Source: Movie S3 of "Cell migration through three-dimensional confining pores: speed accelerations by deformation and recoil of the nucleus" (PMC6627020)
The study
The authors film human HT1080 fibrosarcoma cells moving through 3D collagen or microdevices with pores of set size, and measure nuclear shape and speed.

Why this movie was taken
It illustrates an image-analysis method and is not a real-time recording. Four panels, left to right: previous frame and current frame (fluorescent nucleus, 4 min apart); the segmented current shape turned anticlockwise over the previous one in 1 degree steps through a full circle, with centroids overlaid; and the best fit so far. Pink and green are non-overlapping areas. Printed text gives frame number, rotation angle, an area in pixels (not explained), relative fluctuation (0 is complete overlap, 1 is none) and best rotation. The printed frame number runs from 9 to 11. The cell's marker, cell-cycle phase and treatment are not stated for this movie; HT1080-Fucci in collagen is likely. No scale bar.

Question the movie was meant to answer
How can the change in nuclear shape between consecutive frames be measured separately from a change in the cell's direction?

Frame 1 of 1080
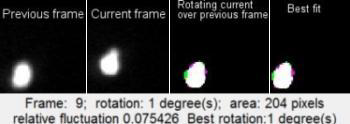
The nucleus is the largest and stiffest part of a migrating cell, so in dense collagen it often limits passage. In other work on confined cells, lamin A/C and chromatin resist deformation, while actomyosin and microtubules pull or push on the nucleus, partly through LINC complexes in its envelope. A fibrosarcoma cell can squeeze through existing pores or widen them with proteases (PMC6015082), and its nuclear outline records the balance of these forces. Only the nucleus is visible here, so the matrix, cell edge and cytoskeleton must be inferred.

Over 4 minutes this nucleus has gone from a slightly lopsided oval to a pear shape with one tapered end, with little change in overall elongation. If the two panels share coordinates, it has also moved by about 0.4 of its own length, and the taper points within about 10 degrees of the way it travelled. That would suit a nucleus drawn forward or entering a narrow gap, but tilting in 3D could give a similar outline.

A cell that turns also reorients its nucleus, which could pass for deformation. Superimposing the centroids removes displacement, and the rotation search will remove in-plane turning. At 1 degree, the first trial, the relative fluctuation is already only 0.075: the nucleus has remodelled locally, mainly along its flanks, while most of its outline is conserved. Whether turning contributes is still untested.

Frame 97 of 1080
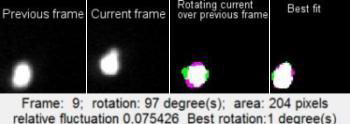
The nucleus has not aged between these views: they replay the same 4-minute step while testing whether turning explains its new outline. Turning the current outline anticlockwise undoes a clockwise turn of the nucleus, so that is the direction tested so far. Small angles fit almost as well, with little mismatch at 17 degrees, but by 65 to 97 degrees the tapered tip and blunt base of the current nucleus jut from the flanks of the earlier one, whose own ends are left uncovered. The best rotation stays at 1 degree and 0.075, so a clockwise turn of up to 97 degrees does not account for the change; anticlockwise turns of the nucleus are still untested.

The nucleus therefore probably kept its long axis while reshaping locally. The part that moves with the rotation is the current outline, so at 1 degree one flank has bulged outward while the sides nearer the taper have drawn in. That suits uneven squeezing by matrix or cytoskeleton, with a stiff lamina and chromatin limiting the change, though a tilt in 3D remains possible.

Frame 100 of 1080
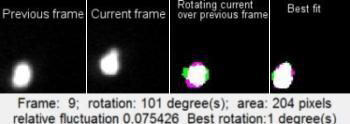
The nucleus itself has not changed: the same 4-minute step is still being tested, now with its current outline turned 101 degrees anticlockwise. Its taper and blunt base still overhang the flanks of the earlier nucleus, whose ends remain uncovered, and the best fit stays at 1 degree and 0.075.

A round nucleus would fit much the same at any angle, so this crosswise mismatch mainly shows that the nucleus is elongated at both times and has an axis that can be tracked. It does not measure extra deformation. In other migrating cells, confinement and cytoskeletal tension often align that axis with the path, which may be the case here. A near-perpendicular turn remains a poor explanation; larger overlay angles, which from a half turn onward amount to undoing anticlockwise turns of the nucleus, are still to be tested.

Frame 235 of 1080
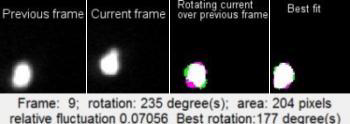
The nucleus most likely kept its long axis through the 4-minute step rather than turning end over end, although the best fit has jumped to 177 degrees. That is only 3 degrees from a half turn, and the relative fluctuation falls just slightly, from 0.075 to 0.071. A real half turn would need about 44 degrees per minute, probably too fast for a nucleus tethered to the cytoskeleton.

The flipped fit puts the new taper over a corner at the opposite, trailing end of the earlier, slightly lopsided nucleus. The front probably narrowed while the rear rounded, as might happen if squeezing or pulling shifted forward. If so, by allowing a flip, the score understates the deformation.

By 213 to 235 degrees the mismatch grows again, as expected for an elongated nucleus. Anticlockwise turns of the nucleus smaller than 125 degrees remain untested.

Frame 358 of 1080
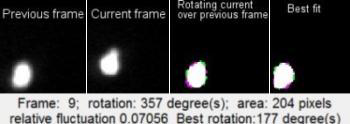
The nucleus has remodelled its outline during this 4-minute step in a way that in-plane turning cannot fully explain. The search has now also covered anticlockwise turns of the nucleus: the overlay has reached 357 degrees, which would undo a turn of only 3 degrees in that direction, and nothing improves on 0.071 at 177 degrees. Around 277 to 297 degrees the taper and base again cross the earlier flanks, then most of the outline realigns by 357.

That near-unrotated view is probably closest to what the cell did, since the long axis lies in nearly the same direction before and after. The new taper extends past the earlier front while the shoulder beside it has drawn in, and a rear corner has been lost as the flank above it bulged. This supports front narrowing with rear rounding, perhaps from uneven squeezing or actomyosin pull, though 3D tilt remains possible.

The half-turn's small advantage is under half a percent of the combined nuclear area and could come from edge placement; saturated signal hides any internal chromatin landmarks that could rule out a flip.

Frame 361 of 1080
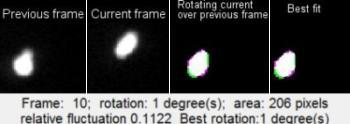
The nucleus has surged forward in a new 4-minute step, straightening from a pear into a slender oval. The previous step's search ended with no better fit than 0.071 at 177 degrees. The pear reappears at the same place as this step's starting shape, so the panels do share coordinates. The nucleus moved about twice as far as in the step before, nearly its own length, broadly where the taper pointed but veering to one side.

The taper was therefore probably a true leading end, as if the front were pulled or squeezed first and the bulky rear followed. In other confined cells, nuclei often advance in bursts as resistance eases or actomyosin force builds; either could apply here.

The long axis now lies close to the path, tilted clockwise from before. At 1 degree, relative fluctuation is 0.112, above the 0.075 seen at that angle last time, but this still mixes reshaping with turning.

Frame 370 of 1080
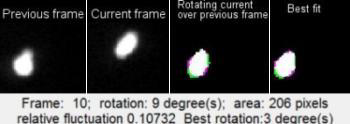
The nucleus has made no new move: this is still the single 4-minute surge, with turning up to 9 degrees tested. Undoing a 3-degree clockwise turn lowers the relative fluctuation only from 0.112 to 0.107, about half a percent of the combined nuclear area. That gain sets no useful angle: the nucleus's own long axis lies about 20 degrees clockwise of the pear's. The printed score is the best so far, so staying at 0.107 means only that no angle from 4 to 9 degrees has beaten it.

The remaining mismatch probably mixes leftover tilt with reshaping. By 9 degrees the new front end lies over the old taper, yet the nucleus still bulges beside that taper and at one rear corner, while the old base stays uncovered at the other corner and along the opposite flank. Such a diagonal pattern is expected from an axis not yet turned back far enough. The front has nevertheless filled out and the broad rear narrowed, as if contents shifted forward through a tight passage or the rear was squeezed. Tilt in 3D could contribute, and larger turns remain untested.

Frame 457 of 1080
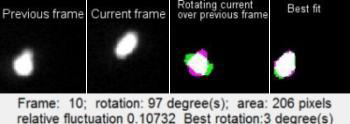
The nucleus has stretched along its length and thinned across its width during this surge, each by about 12%, as well as reshaping front and rear. When its outline is turned back 25 degrees, the new nucleus extends slightly past both ends of the old pear, while the old flanks, mainly one, stay uncovered. Elongation suits a nucleus pulled or squeezed through a narrow passage, with the lamina yielding sideways, though 3D tilt could also change its projected length.

No angle up to 97 degrees beats 0.107 at 3 degrees, yet 25 degrees still fits fairly well. The shallow match sets the angle only loosely, and the axes themselves give a clockwise tilt of roughly 15 to 20 degrees. From 39 degrees on, the ends increasingly cross the old flanks, making a large clockwise turn unlikely. Anticlockwise turns of the cell's nucleus and a flip are still untested.

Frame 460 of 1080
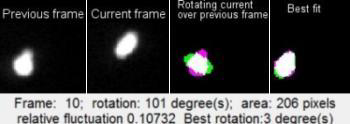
The nucleus has made no new move: this is still the same 4-minute surge, with its later outline now turned 101 degrees anticlockwise. Its ends overhang the earlier flanks while the old taper and base stay uncovered, so this shows that the nucleus was elongated both before and after the surge, not that it deformed further. None of the angles from 98 to 101 degrees beats 0.107 at 3 degrees, so a near-perpendicular clockwise turn remains a poor explanation.

The overhanging and uncovered areas look roughly equal by eye, which suggests the nucleus kept about the same projected area as it went from pear to slender oval. That favours redistribution of its contents along its length, probably by squeezing or pulling, over a large 3D tilt, though it cannot exclude one. The overlay also jumps sideways slightly between neighbouring angles, so the small gain at 3 degrees could be alignment rounding. Anticlockwise turns of the nucleus and a flip remain untested.

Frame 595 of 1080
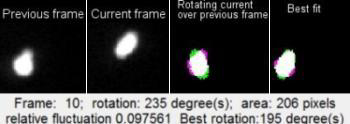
The nucleus most likely tilted clockwise by about 15 to 20 degrees during this surge, rather than tumbling. The best fit jumps to 195 degrees, a half turn plus 15, and the relative fluctuation falls from 0.107 to 0.098. That is only about 1% of the combined nuclear area, so it cannot establish a flip. A true turn that large would need over 40 degrees per minute, and a second near-half-turn in successive steps is implausible.

The extra 15 degrees agrees with the axes and makes the 3-degree tilt look too small. Why the flip wins is unclear: the front and trailing ends of the new nucleus are almost equally wide, so it has become nearly symmetrical, and small irregularities in outline probably decide which way round fits better. Compared with the pear, that evening-out means the front has broadened and the rear has slimmed, as if squeezing or pulling had moved contents frontward.

At 213 degrees the new ends still extend beyond the old pear while a flank stays uncovered, so the lengthening does not depend on which end is matched. Anticlockwise nuclear turns smaller than 125 degrees remain untested.

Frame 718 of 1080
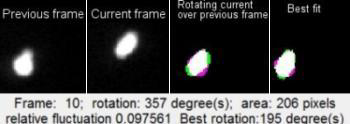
The nucleus most likely surged forward with a modest clockwise tilt while it lengthened, and the anticlockwise turns I had left open are now poor explanations. The search has reached 357 degrees and nothing beats 0.098 at 195. The overlap is lopsided: undoing a 25-degree clockwise turn fitted fairly well, whereas at 337 degrees, which would undo a 23-degree anticlockwise turn, the old taper and base are clearly uncovered and the mismatch is about three times larger.

At 357 degrees the new nucleus protrudes beside the old taper and at the diagonally opposite rear corner, while the other rear corner is left bare. That diagonal pattern is what an uncorrected clockwise tilt leaves.

The roughly tenth of mismatch left after the best rotation is better evidence of deformation, probably from matrix squeezing or actomyosin pull steering the nucleus along its path. Because a flip is allowed, it may understate front-to-rear remodelling, and 3D tilt remains possible.

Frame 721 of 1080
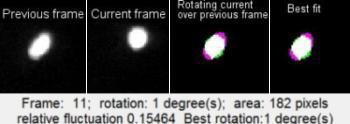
The nucleus has rounded up into a compact, nearly circular shape in a new 4-minute step, advancing only about half as far as in the surge and veering further to the same side. The earlier search ended without improving on 0.098. At 1 degree, both tips of the slender oval are now uncovered while the new nucleus overhangs its sides: it is about a quarter shorter and 10 to 17% wider. In this overlay the overhang lies mainly on one flank, but coarse centroid alignment could cause that. A nucleus leaving a tight passage could round up this way as squeezing or actomyosin pull eases, but no gap is visible. Stored elastic recoil need not be the cause: in fibroblasts passing obstacles over minutes to hours, tension in the lamina and internal pressure were enough to favour a smooth oval (PMC9376816).

The scores match non-overlap divided by summed area if the printed area is the current nucleus: 204 for the pear, 206 for the oval and 182 now. That supports conserved area during the surge, then a 12% loss, perhaps from 3D tilt, volume loss or segmentation. The area loss alone sets a floor of about 0.062 within 0.155, which no rotation can remove.

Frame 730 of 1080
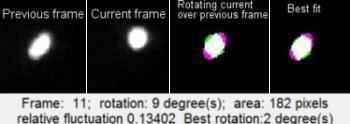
The nucleus has made no new move: this is still the rounding step, with its later outline now turned up to 9 degrees. Its shortening holds up, because both tips of the earlier slender oval stay uncovered at every angle so far.

The best fit improves from 0.155 to 0.134 at 2 degrees. One degree barely moves the edge of so small a nucleus, so this gain is probably alignment rounding, not evidence of turning. Beyond 3 degrees the bulge appears mainly on the opposite flank, so neither one-sided pattern is reliable; widening on both flanks is likelier.

By the score formula, at 2 degrees the oval lost about 18% of its area, mostly at its tips, while the flanks gained only about 7%. The nucleus may have thickened along the viewing axis as squeezing or pull eased and lamina tension rounded it, but 3D tilt or volume loss could also explain this. Larger turns remain untested.

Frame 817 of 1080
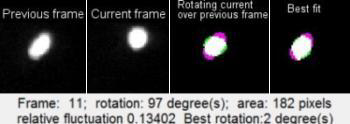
The nucleus has made no new move, but this part of the search strengthens the case that it rounded up in this 4-minute step rather than turning. From 10 to 97 degrees, both tips of the earlier oval stay uncovered and the new nucleus overhangs its flanks. Nothing beats 0.134 at 2 degrees. Quarter turns in the earlier steps made long ends jut out; here the mismatch changes less, because the nucleus now has little long axis left: it is only about 1.1 times as long as wide, against about 1.7 for the slender oval.

Part of the flank overhang comes from laying that remaining axis across the old flanks, so it is weak evidence for widening by itself. Easing of squeezing or of actomyosin tension, letting a tense lamina round the nucleus, remains a guess alongside 3D tilt.

The slight elongation left seems to lie anticlockwise of the old axis, so undoing that turn would need clockwise angles, or their half-turn equivalents, which are still untested. With so round a nucleus, any best angle will say little about the cell's direction.

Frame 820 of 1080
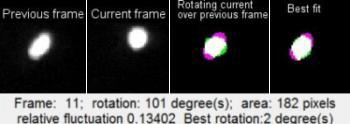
The nucleus has made no new move: this is still the 4-minute rounding step, now tested to 101 degrees. Both tips of the earlier slender oval stay uncovered, so its shortening holds, and no new angle beats 0.134 at 2 degrees. From 97 to 101 degrees one tip becomes better covered while one flank overhangs more, a slight misalignment that says nothing about the nucleus.

The best evidence for widening is that even the narrow axis of the rounded nucleus is 10 to 17% broader than the slender oval's. A rod-like nucleus tipping in 3D would shorten without widening, so this argues for real rounding as squeezing or actomyosin pull eases, though a flattened nucleus tilting in 3D could look similar. Modest clockwise turns of the overlay, which would undo anticlockwise turns of the nucleus, and a flip remain untested.

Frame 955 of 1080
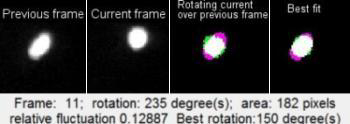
The nucleus still looks shorter and rounder after this 4-minute step, and any turn it made was probably anticlockwise by about 30 degrees rather than a flip. The best fit moves to 150 degrees, which for a nearly symmetrical outline is much like undoing such a turn, as its remaining axis suggested. The relative fluctuation falls only from 0.134 to 0.129, about half a percent of the combined nuclear area, so the angle is weakly supported. That axis now lies about 40 degrees off the path, which veered the other way; the nucleus may have shortened along its route rather than turned.

Near 145 degrees the flanks almost coincide while both old tips stay uncovered, so the shortening is much larger than the widening. By the score formula, about 18% of the oval's area is lost and only 6% gained at the best fit, which fits a modest widening spread thinly along both flanks. Lamina tension rounding the nucleus as squeezing or actomyosin pull eases remains possible; 3D tilt of a flattened nucleus is the main alternative. Direct clockwise turns of the overlay below 125 degrees remain untested.

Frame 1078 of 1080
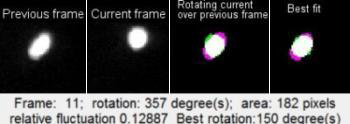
The nucleus ends this step shorter and rounder, and no in-plane turn explains that. The search has reached 357 degrees without beating 0.129 at 150, and both tips of the earlier oval stay uncovered at every angle shown. The direct clockwise turns I had left open, seen at 317 and 337 degrees, leave only thin overhang along the flanks, much like the 150-degree fit. An anticlockwise nuclear turn of roughly 20 to 40 degrees therefore remains possible without a flip, but the angle is poorly defined in so round a nucleus.

The best scores rise over the three steps, 0.071, 0.098 and 0.129, but nearly half of the last could be area loss, so it need not mark the strongest deformation. Over 12 minutes the nucleus tapered, stretched during its fastest advance, then rounded as it slowed. That suits a pulsed squeeze or actomyosin pull, followed by rounding under lamina tension once the load eased, though one cycle cannot establish the link and 3D tilt remains possible.

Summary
A migrating cell must carry its large, stiff nucleus through the matrix. In other confined cells, lamin A/C and chromatin resist deformation while actomyosin pulls or pushes. Only one nucleus is visible here, so those forces are inferred. The movie replays three consecutive 4-minute steps, about 12 minutes of cell time.

From 0 to 4 minutes (frames 1–358), the slightly lopsided oval nucleus moved about 0.4 of its length and became pear-shaped, its taper pointing along its path. From 4 to 8 minutes (frames 361–718), it advanced 0.8 to 0.9 of its length, grew about 12% longer and 12% narrower, and tilted clockwise by roughly 15 to 20 degrees. From 8 to 12 minutes (frames 721–1078), it advanced about half as far, veered further and rounded up, becoming about a quarter shorter and 10 to 17% wider.

Changes within each search are trial rotations, not nuclear movement. The sequence suits a squeeze or actomyosin pull, then rounding under lamina tension as the load eased, but no pore or force is visible and 3D tilt remains possible. Stored elastic recoil is not required (PMC9376816).

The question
The nuclear centroids are superimposed to remove displacement, the current outline is turned anticlockwise through a full circle, and the smallest mismatch is taken as shape fluctuation. Small best angles therefore undo clockwise turns of the nucleus. The movie shows this clearly: minima are 0.071 at 177 degrees, 0.098 at 195 and 0.129 at 150 (frames 358, 718, 1078).

It only partly shows that shape and direction are separated. Near-half-turn fits barely beat small angles, so best rotation is not reliably the cell's turn; matched without a flip, the nucleus turned little in the first step, about 14 to 23 degrees clockwise in the second, and 20 to 40 anticlockwise, poorly defined, in the third. A flip can hide front-to-rear remodelling. In the last step, area loss could supply nearly half the score. Neither 3D tilt nor cell direction is measured independently.

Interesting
First, the nucleus tapered toward its path before its largest advance and rounded afterwards. The front may be pulled or squeezed through first, so shape might predict a surge. In the paper's companion movie of segmented nuclei (Movie S2), only about 2% of 4-minute steps exceeded 0.8 of a nuclear length, and 70% of 23 steps above half a length were followed by rounding, but they came from four nuclei and somewhat shorter steps showed no such trend. Confidence is low. Many nuclei could be tracked at shorter intervals with labelled collagen and actin, with and without myosin inhibition.

Second, nuclear projected area was probably about 207, 204 and 206 units, then fell to 182 with rounding, if the printed area is the current nucleus. The drop could reflect thickening, tilt, volume loss or segmentation; the narrow axis widened, which simple tipping of a rod would not do, but a flattened nucleus could. Confidence is moderate in the drop, low in its cause. Fast 3D imaging of volume, with lamin A/C depletion, could distinguish rounding from the alternatives.

Third, the nucleus lay within about 5 degrees of its path during the surge, but its weak remaining axis lay about 40 degrees off the path when it veered. Nuclear alignment may loosen as confinement or tension eases. Confidence is low because a round nucleus has a poorly defined axis. Imaging the centrosome and chromatin landmarks, with LINC disruption, would test this.

